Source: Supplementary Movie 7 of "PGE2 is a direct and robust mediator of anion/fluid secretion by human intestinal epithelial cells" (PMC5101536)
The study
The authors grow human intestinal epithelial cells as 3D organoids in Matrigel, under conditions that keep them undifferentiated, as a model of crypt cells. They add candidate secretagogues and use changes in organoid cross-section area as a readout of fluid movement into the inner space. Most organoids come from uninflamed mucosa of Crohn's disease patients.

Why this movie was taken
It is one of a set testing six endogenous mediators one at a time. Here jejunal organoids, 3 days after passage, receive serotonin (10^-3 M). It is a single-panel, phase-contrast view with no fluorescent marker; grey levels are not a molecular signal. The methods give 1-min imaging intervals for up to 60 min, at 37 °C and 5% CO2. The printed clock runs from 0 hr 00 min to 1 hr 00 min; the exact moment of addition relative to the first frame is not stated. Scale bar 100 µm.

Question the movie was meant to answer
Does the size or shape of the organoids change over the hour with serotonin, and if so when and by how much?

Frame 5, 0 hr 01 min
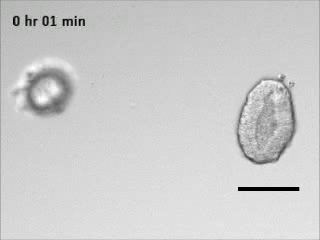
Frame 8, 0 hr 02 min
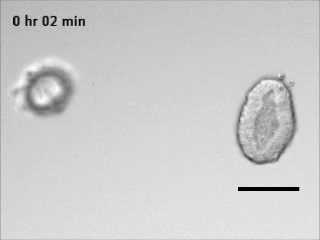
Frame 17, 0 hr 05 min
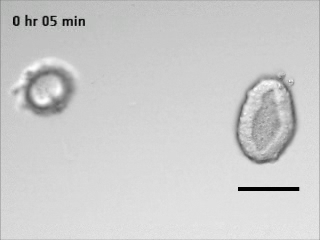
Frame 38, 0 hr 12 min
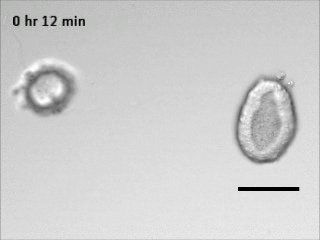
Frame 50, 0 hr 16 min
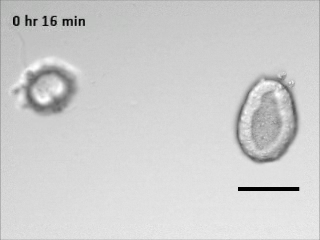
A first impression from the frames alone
The lumen opens mostly at the expense of the wall, so the cells in section seem to lose area while the sac barely grows. Seen: the lumen goes from a narrow spindle at 1-2 min to a broad kite shape by 12-23 min, and the wall thins on both flanks. The outer outline steps out only slightly and the sac does not lengthen. The lumen gain is therefore proportionally much larger than the outer gain. Known: secreting cells that lose KCl through apical chloride and basolateral potassium channels can shrink. Inference: a small secretory response, or a transfer of volume from cells to lumen, could be nearly invisible to the outer-area readout used in the study. Serotonin might then be a weak lumen-opener scored as a non-responder. Against this, the rim blurs over the same minutes, so a changed optical section could produce all or part of it.

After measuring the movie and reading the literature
Serotonin organoid's lumen widens while outer size stalls
In 1 of 1 sharply imaged serotonin-treated gut organoid, the inner cavity grew about 40% in section between minutes 2 and 23 while the outer outline grew far less, but most of the mismatch is what stretching a thick-walled sac predicts, and no vehicle control or 3D image tests whether serotonin caused it or whether the cells shrank.

What cannot be tested here comes first: there is no vehicle movie, no second serotonin movie, no inhibitor, no z-stack and no volume dye. Neither serotonin as the cause nor cell shrinkage can be established.

What is seen, in 1 of 1 in-focus organoid: between 2 and 23 min the lumen rose from 2,581 to 3,605 um2 (+40%), the outer rim gained 0.5%, and sectional wall area fell 13%. Six of six tracing settings agree within a few points. Mid-line walls thinned from about 25-26 to 21-22 um. The opening levelled off and receded slightly by 60 min.

Several measurements soften 'the sac barely grows'. The rim area had already risen about 8% in the first two minutes, before the lumen is traceable. Other outer definitions give +2.4% or, with the halo, about +7.7% over the same later interval, and mid-line width grew 5%. All are far below the lumen's gain, but they reduce any apparent loss of wall.

A thick-walled sac must lose sectional wall area when inflated, even if no cell loses volume. Treated as a spheroid, constant cell volume predicts an 8.7% fall against 13.4% seen. The remainder is about 6% of wall volume, or one pixel in width; counted from frame 1 it runs from -5% to +5%. Unseen height could erase it.

Focus drifts in the fastest phase and may inflate the early change. It is unlikely to explain everything: the lumen gained another 11% after sharpness levelled off and did not shrink back when sharpness recovered. Blur alone made the traced lumen smaller, though that does not mimic a change of focal plane.

Early lumen opening with wall thinning appears in 4 of 5 other movies, measured by caliper only in histamine, where the outer caliper gains about a fifth of the lumen gain, as here. The later stall repeats in 0 of those 4. Bradykinin lacks an obvious opening, but started from different shapes and could not be measured. So this organoid resembles the opening minutes of ordinary swelling that then stops; handling could be the trigger.

The paper says serotonin had no clear effect and plots outer-area changes near -3%, -5% and +7%, without measuring the inner rim. Lumen fraction and wall flattening are already known readouts, and lumen inflation mechanics are modelled. What is left is one organoid's tracing. The decisive test is vehicle versus serotonin with confocal stacks and a volume dye, with and without bumetanide.

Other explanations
1. Changed optical section or phase-contrast refraction produces most of the opening (about 20%). For: frames 1-5 show surface granularity, later frames a mid-section; debris and rim blur as the lumen appears. Against: lumen gain after frame 21 at roughly constant sharpness and no reversal later. The blur test cannot mimic a true z change, and sharpness is not a signed z measure, so this rival is weakened, not excluded.
2. Handling (medium addition, temperature, osmotic change) opens small closed lumens whatever the drug. This concerns the trigger, not the geometry, and is compatible with the best reading; I cannot separate it from a serotonin effect. For: onset within 1-3 min in several movies, no vehicle. Against: bradykinin lacks an obvious opening, but its organoids differed at the start.
3. Cell volume transferred to the lumen (KCl loss, shrinkage) as the dominant cause (about 5%). For: residual of 4-6% from frame 8. Against: sign depends on baseline, size is one pixel in width, and a small gain in unseen height erases it. Using the larger outer-growth measures would reduce or remove it.

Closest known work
Nearest: PMC12920202 (passages opened): mouse small-intestinal organoids; cytokines raise luminal area as % of total area with apparent epithelial flattening, and bumetanide blocks the swelling. Same: lumen/total readout, wall flattening. Different: stimulus, species, hours not minutes.
PMC10937908 (passages opened): patient intestinal organoids; lumen area as a fraction of the whole organoid is an established secretion readout. Different: CFTR modulators and forskolin.
PMC11999871 (passages opened): PGE-driven lumen inflation and a model with variable epithelial thickness. Different: no serotonin.
PMC10572896 (search opening only): steady-state lumen area alongside forskolin swelling.
Left as new: only the minute-scale lumen, wall and outer tracing in one serotonin-exposed human organoid. Title/abstract searches returned no paper on lumen versus outer area after serotonin or direct serotonin-driven secretion in human organoids; that is a limited search.

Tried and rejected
First segmentation mis-centred, ran into the scale bar; discarded. Lumen traces for frames 1-7 jump; not used for percentages. Threshold-mask outer areas include halo, debris and sometimes neighbours; coarse cross-check only, and they give more outer growth than the rim trace. Bradykinin cyst trace leaked; discarded, so there is no measured negative control. Ring measure of the out-of-focus left organoid erratic; discarded; by eye its bright centre also widens in frames 1-14, but it is out of focus. Histamine caliper usable only for frames 8-38 (luminal debris later). About three movie frames per clock minute with small steps between them and a larger step at frames 4-5, so frames are not independent time points.

